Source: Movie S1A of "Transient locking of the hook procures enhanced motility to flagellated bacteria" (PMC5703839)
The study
The authors film fluorescent flagella of swimming bacteria in confining media (soft agar and a liquid crystal) to learn how cells change swimming direction there. A flagellum is a rotary motor, a short flexible hook and a long helical filament.

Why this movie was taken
It is an example of a cell in the agar experiments. The bacterium is Salmonella strain EM800, which has a normal motor but only one flagellum, in 0.3% agar at room temperature. The filament protein FliC carries a cysteine labelled with an Alexa Fluor dye (546 or 488; which one is not stated), shown in green. The agar and any obstacles are not visible. Filament shape is used to infer rotation: the normal form is left-handed (counterclockwise), curly and semi-coiled forms are right-handed (clockwise). Single view, 100x objective, 193 frames per second; the clock runs from 0 to 388 ms. No scale bar is seen in the frames supplied. A circular-arrow icon at lower left probably marks rotation direction, but the text does not explain it.

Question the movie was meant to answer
How do the shape, rotation and orientation of the filament, and the position of the cell body, change over time near an obstacle in agar?

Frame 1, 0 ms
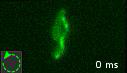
A single Salmonella cell is being driven by its only flagellum inside a soft agar mesh that we cannot see. At the flagellum's base, an ion-powered rotary motor turns the flexible hook, which passes torque to a long helix of FliC. In Salmonella generally, counterclockwise rotation of the left-handed normal helix pushes the body forward. When the chemotaxis signal CheY-P binds the motor's switch, rotation reverses, and the torque can flip FliC subunits into another packing, giving right-handed semi-coiled or curly forms. With one filament there is no bundle to come apart, so the movie can test how reversal and shape change alone move or reorient a cell near an obstacle.

Here the labelled FliC marks the filament as a bright wavy line that runs along one flank of the cell and continues beyond one pole. The faint, broad glow beside it is probably the cell body, perhaps from dye bound to its surface. This gentle wave fits the normal form, and the icon, if it marks rotation, points counterclockwise, so the motor is probably in its pushing state. One projection cannot establish handedness, and the hook's attachment point is not resolved. Whether the cell is swimming or already stuck needs later frames.

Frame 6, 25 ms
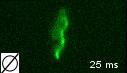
The flagellum turned but the cell made no headway, and rotation may now be stopping. Up to 20 ms the filament's bends appeared to travel from the protruding end toward the body's far pole, by about one wavelength. That suggests roughly 50 turns per second, or more if turns were missed between samples. Both poles of the body stayed in place, although a freely swimming Salmonella would typically move a visible fraction of its length in 25 ms. The unseen agar therefore probably holds it, and the torque works against fluid drag and the obstacle.

Between 20 and 25 ms the bends advanced only about a third as far as in earlier steps, and the icon became a struck-through circle, probably marking no rotation. The motor could be pausing before a switch, perhaps with CheY-P acting on it, or stalling under load. The gentle wave persists, so FliC shows no sign of repacking. The protruding end lies clear of the body, so it must be the filament's free tip. A counterclockwise normal helix sends waves from base to tip, so the apparent tip-to-base motion fits the pushing state only if sampling reversed it, with the filament really making about three quarters of a turn per frame, near 140 turns per second.

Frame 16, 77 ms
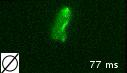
The filament is being drawn in toward the body's far pole while the body stays put, which suggests that FliC is starting to gather there into a more compact shape. Until about 51 ms its bends barely advanced, so rotation appears halted, and the icon still shows no rotation. Then the protruding free tip drew back, more than half of the way by 62 ms, and by 77 ms it barely cleared the near pole. The total shift is about half a body length. As the tip withdrew, a bright spot appeared at the far pole by 56 ms and grew, while the stretch between kept its gentle bend and brightness. Total fluorescence hardly changed, so labelled FliC was moved to the far pole, not lost from focus.

This places the hook at or near the far pole. Clockwise torque entering there may have begun repacking the basal FliC into a shorter semi-coiled or curly form, reeling in the rest. Alternatively, the flexible hook may be letting the filament bend over and slide. No helix of new pitch is resolved yet, so neither clockwise rotation nor a polymorphic switch is established.

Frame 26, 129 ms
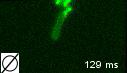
The filament has left the body's flank and now projects from the opposite pole as a tight zigzag, probably repacked FliC, while the body stays anchored. By 88 ms labelled FliC had cleared the near pole and made a small loop at the far one. By 103 ms it was concentrated at the far pole, and from 113 ms a tight zigzag reached beyond it and out of view. The bare body left behind looks slimmer, so some of its earlier breadth was probably filament lying along or around it.

The compact region began at the hook pole and absorbed the rest of the filament, the order expected if torque through the hook drives repacking. The zigzag's short pitch fits a right-handed semi-coiled or curly form, though a buckled normal helix could look similar. A change of hand also needs several turns of twist, so the motor may have run clockwise for part of this time. The icon still marks no rotation, but in a sister film of the same study it also covers the moment when tight bends form, so it does not exclude brief, unresolved turning. From 119 to 129 ms the zigzag barely changes phase, as expected of a filament that is no longer spinning. Thrust is not yet evident.

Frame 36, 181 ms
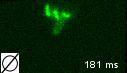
The filament is swinging about the body's far pole, probably on its flexible hook, without clear sign that the motor has restarted. Up to 145 ms its zigzag reached beyond that pole. It then tilted sideways and by 181 ms lay across the far end of the body, extending mainly to one side from its attachment there. From 165 ms the same three bright segments spread slowly apart without travelling as a wave, in keeping with halted rotation. Drag, elastic recoil or contact with agar could drive this.

The segments lie about one body width apart, slightly less than half the spacing of the gentle bends seen at 25 to 51 ms. In E. coli the curly pitch is likewise about half the normal one (PMC7522084), so FliC repacking to a curly or semi-coiled form gains support, although tilt also shortens a projected pitch.

The body is no longer strictly fixed: from about 145 ms its near pole has crept toward the filament by about a seventh of the body's length. The filament may be pulling it, or it may be tilting out of the focal plane. Sustained propulsion is not evident.

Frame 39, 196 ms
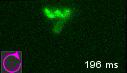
The motor has probably restarted and is now turning the filament clockwise. From 181 to 191 ms the three bright FliC segments kept nearly the same arrangement, as expected of a halted helix. Within the next 5 ms they changed together: the upright outer segment slanted, and the zigzag became a continuous W across the body's far pole. The icon switched at the same moment from no rotation to an arrow that appears to run clockwise.

Clockwise torque, normally favoured by CheY-P binding to the switch, would suit a right-handed semi-coiled or curly filament. The bends are still closely spaced, so repacking, if it happened, probably came before this restart. One phase change cannot show direction or handedness, and tilting of the filament on its hook could contribute.

The body's near pole has barely moved, so renewed rotation has not yet produced clear thrust, and the agar may still be restraining the cell.

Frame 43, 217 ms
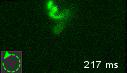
The motor has probably reversed again, from clockwise to counterclockwise, and the filament seems to be changing shape from its base outward. From 196 to 212 ms the tight bends shifted from frame to frame, as a turning helix would, while the filament swung from lying across the far pole to pointing obliquely away from it. By 217 ms the stretch nearest the pole had opened into one smooth, wide arc, but the outer part kept its tight zigzag. The icon changed at the same moment, probably to counterclockwise.

Left-handed torque entering through the hook would convert FliC near the base to the normal form first, leaving a semi-coiled or curly end. Bending or defocus of the basal part could look similar.

The body's glow leads to the filament's inner end, so it probably attaches there and extends to one side. The body's near pole has not moved in this interval, and its visible part leans perhaps 15 degrees more than at 129 ms, far less than the filament has swung: the filament is still reorienting ahead of the cell.

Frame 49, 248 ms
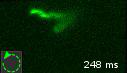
The flagellum has probably finished returning to its normal form, with the change running from base to tip in about 30 ms. At 222 ms the smooth stretch was already reaching outward from the body. The tight bends shrank to a compact knot at the outer end by 227 to 233 ms, then to a small hook at 238 ms, and by 248 ms a long, gentle wave replaced them. This order strengthens the idea that counterclockwise torque entering through the hook repacks FliC successively along the filament. Unbending or tilting could add to it, and the dimmer basal part is probably out of focus.

As it lengthened, the filament swung about its attachment near the far pole, and now makes an acute angle with the body. In the normal form, counterclockwise rotation would push toward the hook, now along an axis oblique to the body. The body has begun to turn as well: its near pole stays in place, but its hook end has leaned over by roughly 10 degrees since 217 ms, although the defocused filament base could exaggerate this. The filament has moved much farther, so it still leads in setting a new thrust direction.

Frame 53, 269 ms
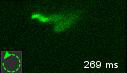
The motor is now turning the normal-form filament steadily, but the cell is still making no clear headway. The outer FliC wave alternates between two opposite phases: an arch then a dip at 248, 259 and 269 ms, and a dipped or flattened stretch at 253 and 264 ms. That fits about half a turn per frame, or nearly 100 turns per second, though extra turns could be missed. Sampling so close to half a turn cannot reveal direction, so counterclockwise rests on the normal-looking shape and the icon. The gentle wave persists with no tight bends returning, which supports completed repacking.

While turning, the filament also swings gradually toward the body's flank, narrowing the angle between them. The hook probably allows this, and drag or contact with agar may drive it. The body's near pole stays put. The glow at the hook end seems to reach slightly farther out, perhaps early movement led by that pole, but tilting into focus could look the same.

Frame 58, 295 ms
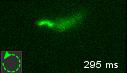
The normal-form filament now lies nearly in line with the body while still turning, because the body has swung toward the filament as much as the filament has folded toward the body. The open wedge between them at 269 ms has almost closed by 295 ms: the body's long axis turned by roughly 13 degrees about its near pole, and the bright outer FliC, now trailing past that pole, shifted toward it. Torque and drag from the filament acting through the bent hook, and perhaps agar contact, probably produce this alignment together. The thrust now points nearly along the cell's long axis.

From 279 to 295 ms, an arch became a slope, then a dip, then an arch again. Followed this way, the bends move outward toward the free tip, as expected for a left-handed helix turning counterclockwise. One cycle in about three frames suggests some 60 turns per second, slower than my earlier estimate, although missed turns could alter both speed and direction.

The filament tip has drawn in by roughly a tenth of a body length, and the hook end reaches out by about as much. This may be the first hook-pole-first movement, but the near pole has barely shifted, so escape is not established.

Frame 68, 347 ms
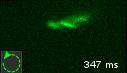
The cell is probably moving hook-pole-first, pushed by its normal-form filament. From 295 to 347 ms the trailing filament tip advanced toward the hook pole by about a quarter of a body length, and the hook end and the fluorescence as a whole moved the same way by a similar amount. The advance was fairly steady until about 341 ms. The body's dim near end, fixed until 295 ms, seems to follow, though overlapping FliC hides its edge.

Because both ends and the centre moved together, folding of the filament alone cannot explain it. The body also kept swinging toward the filament's axis, and light near the hook pole sharpened, suggesting that the cell tilted into focus. Tilting could exaggerate the gain at the hook end, but not the matching gain at the tip.

The bends remain gentle while changing from arch to slope to dip, in keeping with continued rotation without FliC repacking. The icon still probably indicates counterclockwise. Body and thrust are now nearly aligned, probably helping the cell back out along a new path, but full release from the agar is not yet shown.

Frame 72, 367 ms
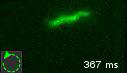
The motor keeps the normal-form filament turning, and the filament has now settled along the body, but the cell's advance has paused. At 347 ms the sharp FliC wave lay to one side of the body's broad glow; by 367 ms it overlaps that glow in one nearly straight, oblique track. Mainly the middle and hook-end parts of the filament shifted sideways, by about a body width, while its free tip held nearly the same place. Drag on the turning filament and its flexible hook probably drew it over the body, perhaps with the agar guiding both.

The gentle bends alternate between two opposite phases from one frame to the next, consistent with roughly 100 half-resolved turns per second; direction cannot be read at that sampling. No tight bends return, so FliC shows no renewed repacking.

Neither end gained appreciably along the cell's axis in these 20 ms, after the steady hook-pole-first gain up to about 341 ms. The agar may have caught the cell again, although its thrust is now well aligned.

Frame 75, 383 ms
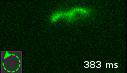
The motor is still turning the normal-form filament, and the cell and filament drift sideways while gaining a little ground along their shared axis. FliC changes from a nearly straight track at 367 ms to an arch and dip at 372 ms, flattens at 378 ms, and by 383 ms returns to almost the 372 ms shape. This two-frame repeat fits continued rotation near the sampling limit, with no sign of another reversal or of tight, repacked bends.

The track shifts across its own length by roughly half a body width, and creeps hook-pole-first by just under a tenth of a body length. The body, rotating against the filament's torque, may be wobbling or rolling along agar, or the hook may be letting the filament swing again; faint glow left on one flank fits partial separation from the body.

Near the end of the clip, the filament has clearly changed shape and reoriented, but escape from the agar remains unseen.

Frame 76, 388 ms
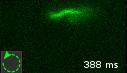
The motor is probably still turning the normal-form filament as the clip ends, with no visible release of the cell. In this last 5 ms, the FliC wave changed from two arches with a dip between them to a single slope leading into one broad crest. That is about half a wavelength, consistent with roughly 100 turns per second, but too coarsely sampled to show direction. The bends stay gentle, so FliC shows no sign of repacking again.

The filament stretch over the body's glow, probably the hook end, has dimmed and blurred, most likely from tilt out of focus or helical phase, and neither end of the cell moved measurably along its axis.

Across the movie, the filament was probably drawn to the hook pole as it tightened, projected beyond that pole, reversed twice, returned to normal form from its base and came to lie alongside the body. The body turned later and more slowly, then advanced hook-pole-first along its new axis by roughly half a body length after 264 ms: a new direction is visible, but a completed escape is not.

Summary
A Salmonella cell in unseen agar changes its thrust axis using one flagellum: an ion-driven motor turns a flexible hook, which turns a helical FliC filament. At 0-20 ms the gently waved, normal-looking filament turned along the body without moving the cell. From 25 ms rotation seemed to halt. From 51 ms the free tip was drawn in along the body while FliC gathered at the opposite, hook-bearing pole, and by 113-129 ms the filament projected beyond that pole as a tight zigzag, probably semi-coiled or curly. It then swung across that pole by 181 ms. Turning, probably clockwise, resumed at 196 ms. Around 217 ms the motor probably reversed to counterclockwise, and the normal form returned from base to tip by 248 ms. From about 222 ms the body also began turning about its near pole, and by 295 ms filament and body were nearly in line. From 295 to about 341 ms the cell advanced hook-pole-first by about a quarter of a body length, then paused and mainly drifted sideways until 388 ms. Escape was not seen.

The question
The movie answers it partly. Shape is clearest: gentle wave (0 ms), tight zigzag at a little less than half the earlier spacing (129-202 ms), gentle wave again (248 ms). Orientation is also clear: the filament lies along the body, projects from the hook pole, forms an acute angle with the body (248 ms), then lies alongside it (295-347 ms). The body is fixed until about 145 ms, shortens slightly in projection by 191 ms, and turns mostly after 222 ms, by about 40 degrees up to 331 ms. The whole cell gains roughly half a body length along its new axis between 264 and 388 ms. Rotation is least certain. Bends change phase at 0-20 and after 196 ms and barely change at 25-51 and 165-191 ms, but direction rests on shape and an unexplained icon. The obstacle is invisible, so its role is inferred.

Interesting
1. The tightening spread from the hook pole (56-113 ms) before rotation visibly resumed (196 ms). Fluorescence was conserved, so FliC was moved, not lost from focus. Brief, missed clockwise torque may have repacked it, or stored strain may have buckled the filament. A sister film also carries the no-rotation icon while tight bends form, so the icon does not settle this. Confidence is moderate for repacking, low for its drive. Faster, three-dimensional imaging would separate these, as would FliC mutants locked in one form.

2. Normal form returned from base to tip in about 30 ms (217-248 ms). Torque entering through the hook may drive a travelling FliC conversion. Confidence is moderate, since tilt could contribute. Tracking the front with a scale bar while varying medium viscosity or motor torque would test this.

3. The filament reoriented first (145-248 ms), the body turned mostly afterwards (222-331 ms), and the axial advance came last (mainly 295-341 ms). The bent hook and filament drag may steer a trapped cell before thrust can move it. Confidence is moderate for the order, low for the cause, because agar contact or tilt could act too. Hook-length or hook-stiffness mutants, filmed with visible obstacles and a separate body label, would test it.

